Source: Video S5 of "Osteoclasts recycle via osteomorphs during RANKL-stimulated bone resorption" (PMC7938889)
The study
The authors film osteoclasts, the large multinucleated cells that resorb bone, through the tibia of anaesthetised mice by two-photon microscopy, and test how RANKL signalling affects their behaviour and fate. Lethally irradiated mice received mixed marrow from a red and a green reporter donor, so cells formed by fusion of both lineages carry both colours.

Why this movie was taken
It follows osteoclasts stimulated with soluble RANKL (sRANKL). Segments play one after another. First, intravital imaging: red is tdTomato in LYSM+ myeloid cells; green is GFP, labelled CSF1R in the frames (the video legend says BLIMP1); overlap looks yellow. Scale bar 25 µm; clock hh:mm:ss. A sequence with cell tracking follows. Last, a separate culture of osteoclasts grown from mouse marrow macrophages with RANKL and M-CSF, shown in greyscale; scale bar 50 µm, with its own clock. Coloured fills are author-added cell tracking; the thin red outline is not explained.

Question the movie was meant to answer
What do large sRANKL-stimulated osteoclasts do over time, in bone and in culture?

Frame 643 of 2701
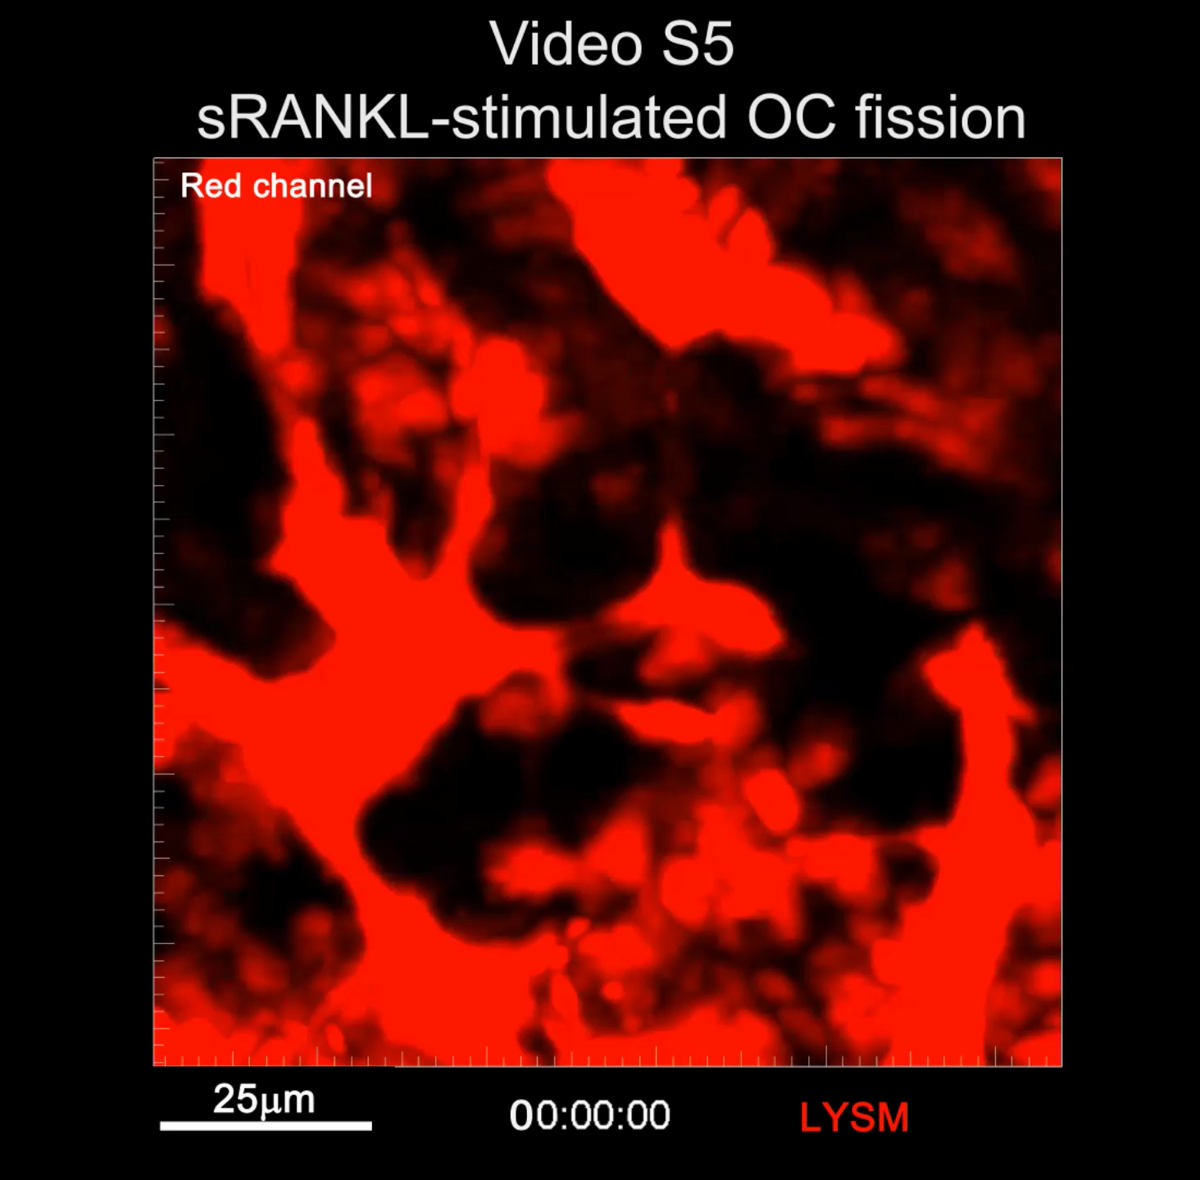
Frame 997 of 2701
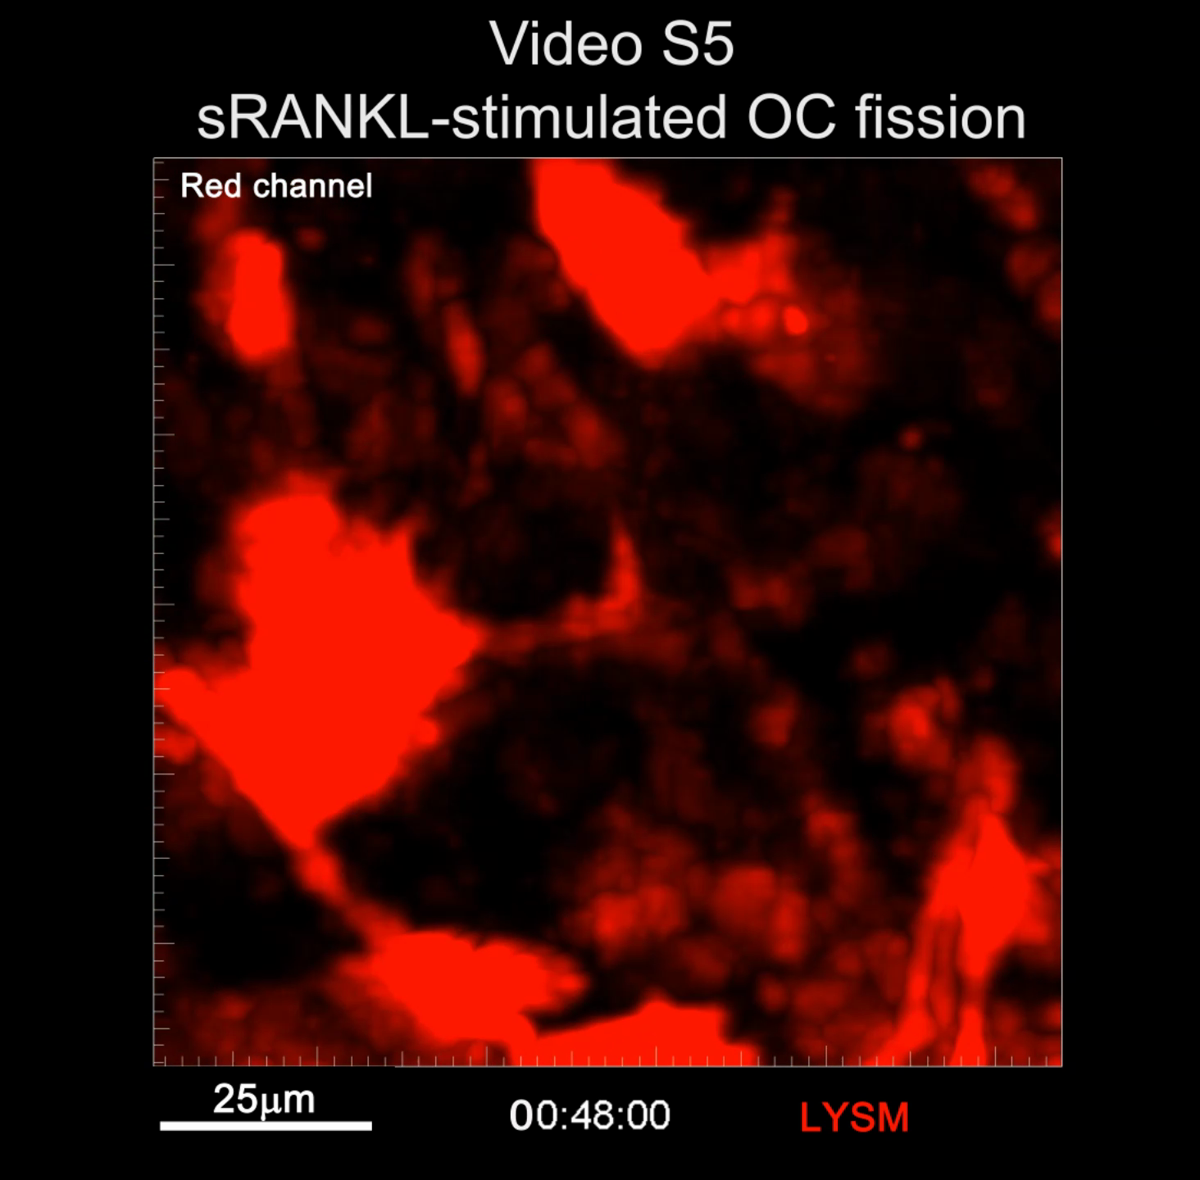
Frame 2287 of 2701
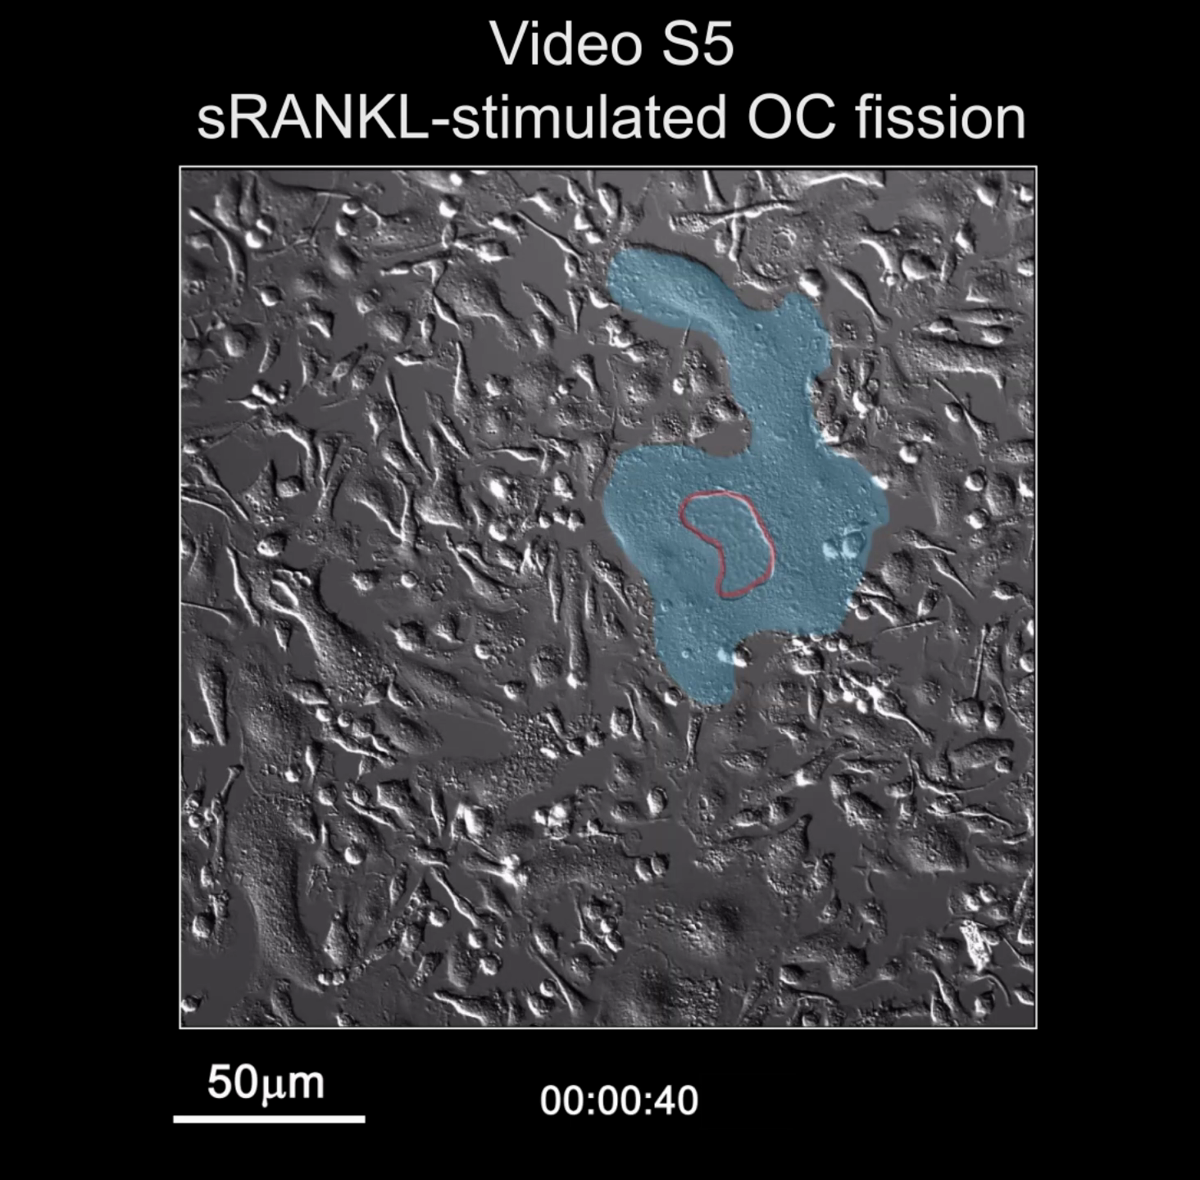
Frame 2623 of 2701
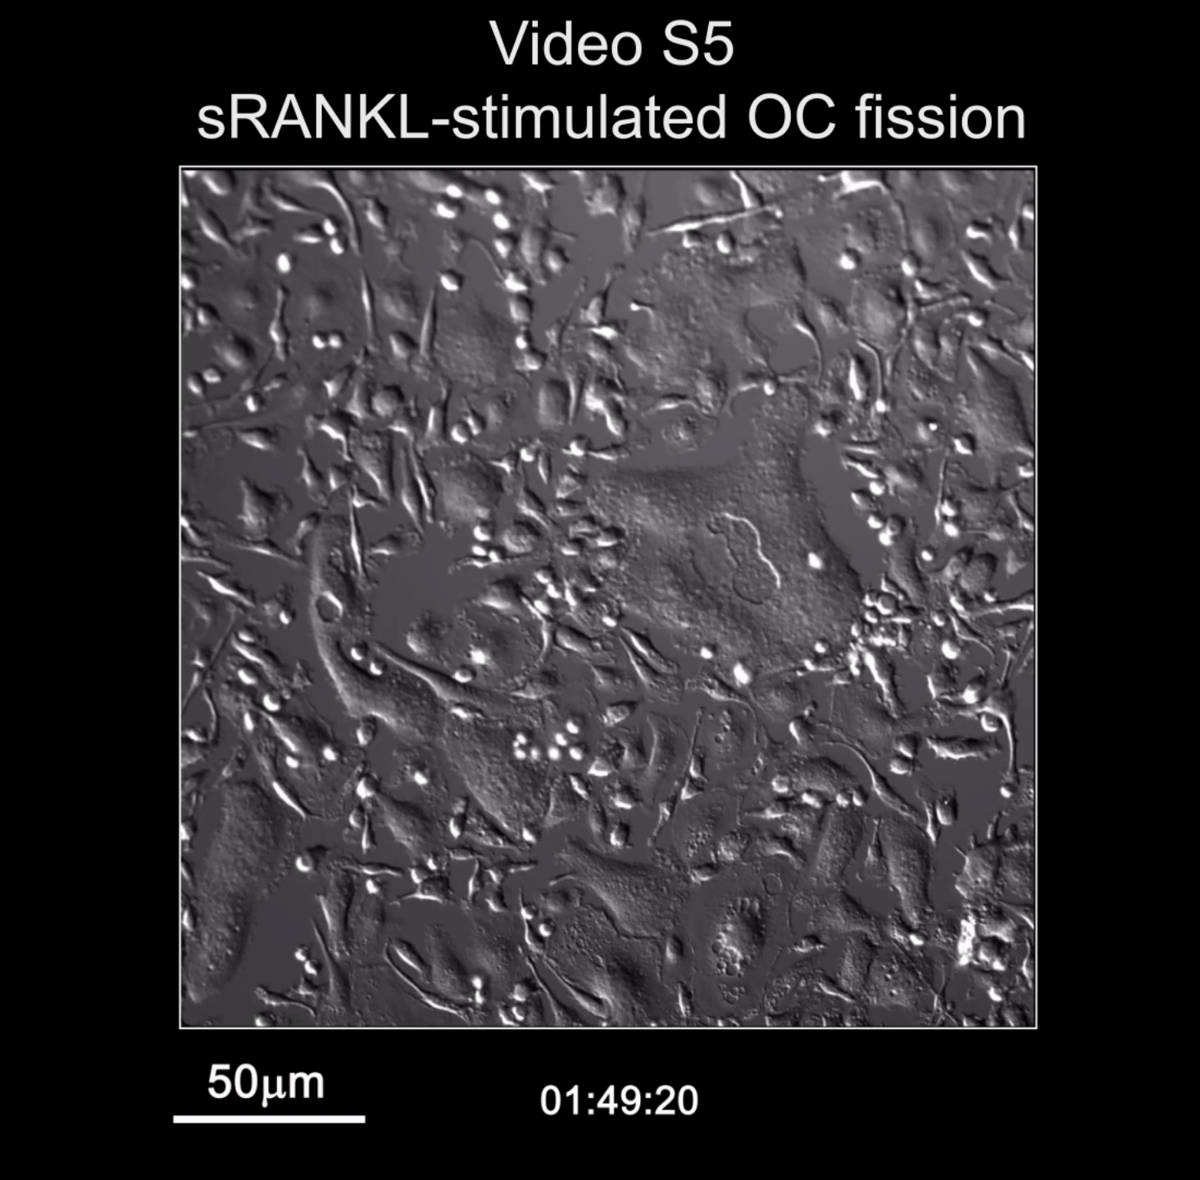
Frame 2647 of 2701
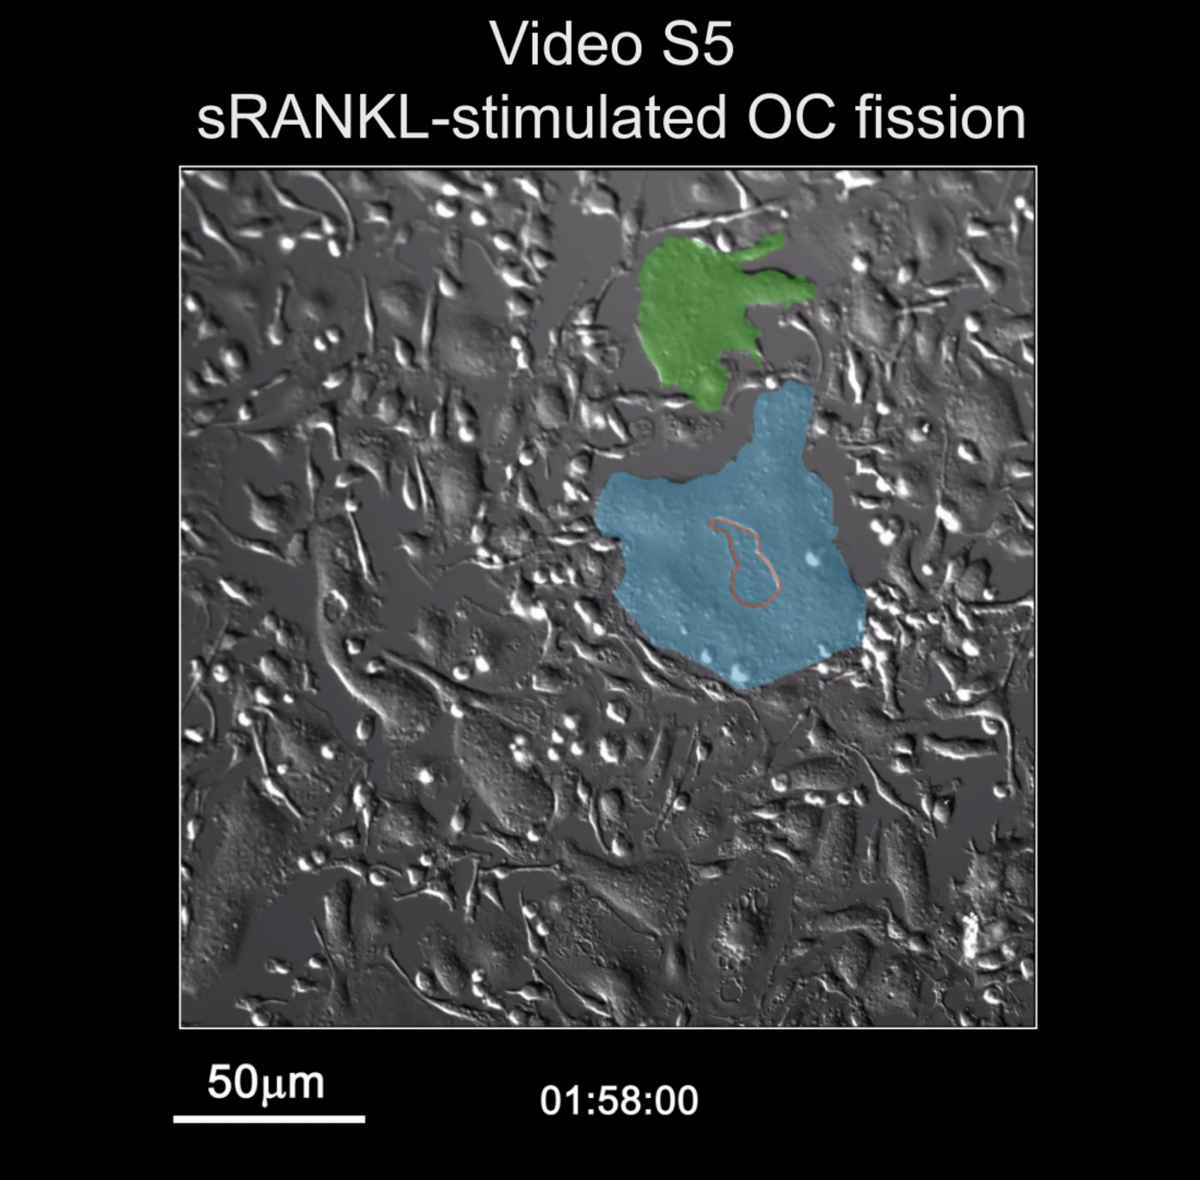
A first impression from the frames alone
A thin tether outlives the assigned fission, and in culture the lower cell advances back along it. Frames: bone is labelled Fission at 0:46, but a strand still spans the gap at 0:48, 1:04 and, in the first run, 1:50. The culture is labelled at 1:05-1:07, while the notes record a taut thread at 1:24 that then shortens as the lower cell extends an arm up its track. Established: osteoclast bridges in other cultures can lengthen, shorten or break. Inference: sister cells may share cytoplasm, signals or organelles for up to an hour, and the tether may act as a guide for re-approach. Fission would then be a reversible tethered state rather than a cut.

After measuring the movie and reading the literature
Splitting bone cells stay tethered after labelled fission
In one mouse bone-resorbing cell scored as having split at 46 minutes, a strand still appeared to join the two parts for about 70 more minutes, much like the stretching and shortening bridges already described between splitting osteoclasts in culture.

What cannot be tested here comes first: no dye transfer, membrane label or cutting experiment exists, so shared cytoplasm is untested, and the tether-guidance idea was not favoured by the one test I could run.

Osteoclasts are multinucleated, and the source paper argues that under RANKL they split into motile daughters that can re-fuse. The first reader noticed a strand outlasting the moment called 'Fission'. In the one bone event I measured, of five labelled in this movie, it does.

The lower lobe is recoloured as a new cell at 0:46, yet red signal joins the two fills. It thins and thickens until it fades at 1:53-1:55 and is gone at 1:57. The weakest point of the best joining path stays at 86-175 grey levels over a background of 10-27, then falls to 26-39, about 69 minutes after the label. This is an upper limit, since the path may take any route. The first run has a side-route floor of 62, and a fixed-axis profile failed, reading 115 after the break. The case therefore rests on the frames plus one path measure. A process of one cell touching the other would look alike.

In culture (one cell), a broad neck is drawn out into a straight thread by about an hour, labelled at 1:05-1:07 and still attached at 1:24. The lower cell then spreads about 12 um up its track, by eye. A small round body sits at the thread's foot by 1:32, and no taut thread remains by 1:45-1:54. The front gains 11-16 um toward the thread, but also 16.5 um elsewhere, while flanks retreat. The cells end farther apart, 6.3 um by the authors' fills.

Repetition is thin: in Video S8 a line outlasts one label by about 35 minutes and a neck outlasts another by minutes, but a third contact parts within about 14-24 minutes of its label. Video S7 is ambiguous.

The paper names the culture thread a 'retraction nanotube' and marks it in Figure 3E, but plots the bone event as a clean volume split near 0:46. I viewed Figures 3 and S1, not Figure 4. Jansen et al. in 2012 already described, in culture, bridges that lengthen, shorten, and break, with later re-fusion; a reply puts fission at hours or less.

So the picture is real but mostly known. What is left as new is one bone event with a measured delay. Photoactivated GFP in one half would decide whether sisters still share cytoplasm.

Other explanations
1) Retraction fibre, or closed process, with no exchange: not excluded; the source legend says 'retraction nanotube'. Against in bone: tdTomato signal on the joining path exceeds background, but a process of one cell touching the other would look alike. About 35% at the late stage.
2) A neighbouring LYSM+ cell or process overlapping in projection: could fill some frames (path value fluctuates 86-175; bright unrelated object on the axis at frame 1291). Against: alignment viewed for over an hour. About 15%.
3) Saturation or smoothing joining two close bodies: against, the gap is mostly 11-15 um and post-break frames read 26-39. About 5%.
4) Culture advance is ordinary reshaping: 16.5 um gain in another direction and flank retreat. About 80%.
5) A small round cell severs the thread, as Jansen proposed: a round body sits at the foot from about 1:32. One case, suggestive; about 25%.

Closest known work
PMC3349023 (opened; Jansen et al. 2012), nearest: SAME - rabbit and mouse osteoclast compartments joined by thin tubular cytoplasmic bridges (up to 150 um) that lengthen, shorten as compartments return, and often break; separated bodies can re-fuse; small mononuclear cells at the break. DIFFERS - culture only. LEFT AS NEW: one bone event with a measured delay of about 69 min between the fission label and optical separation. PMC3397214 (opened; reply to Pavlos and Ng): fission in 1-2 h or a few hours; the original letter was not available. PMC7938889 (source, opened): retraction nanotube and recycling. PMC9718877 (opened by search words) and PMC10703810 (same): recycling and fission counts; no tether in the passages returned. PMC5532409, PMC12558046 (abstract openings only): actin tubes between osteoclasts; tubes before fusion.

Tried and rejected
Fixed-axis strand profile: failed, reading 115 after the break and 36-54 while the strand was visible. First-run path metric: side-route floor of 62, so the drop rests on the second run, a replay of the same recording. Culture kymograph: qualitative only. Tether guidance: directional gain exists but is not unique; rejected as shown. Registration on the cell outline disagreed with whole-field drift of zero, but the outline itself changes shape. General claim about fission counts in all fate maps: dropped, since 1 event was measured.

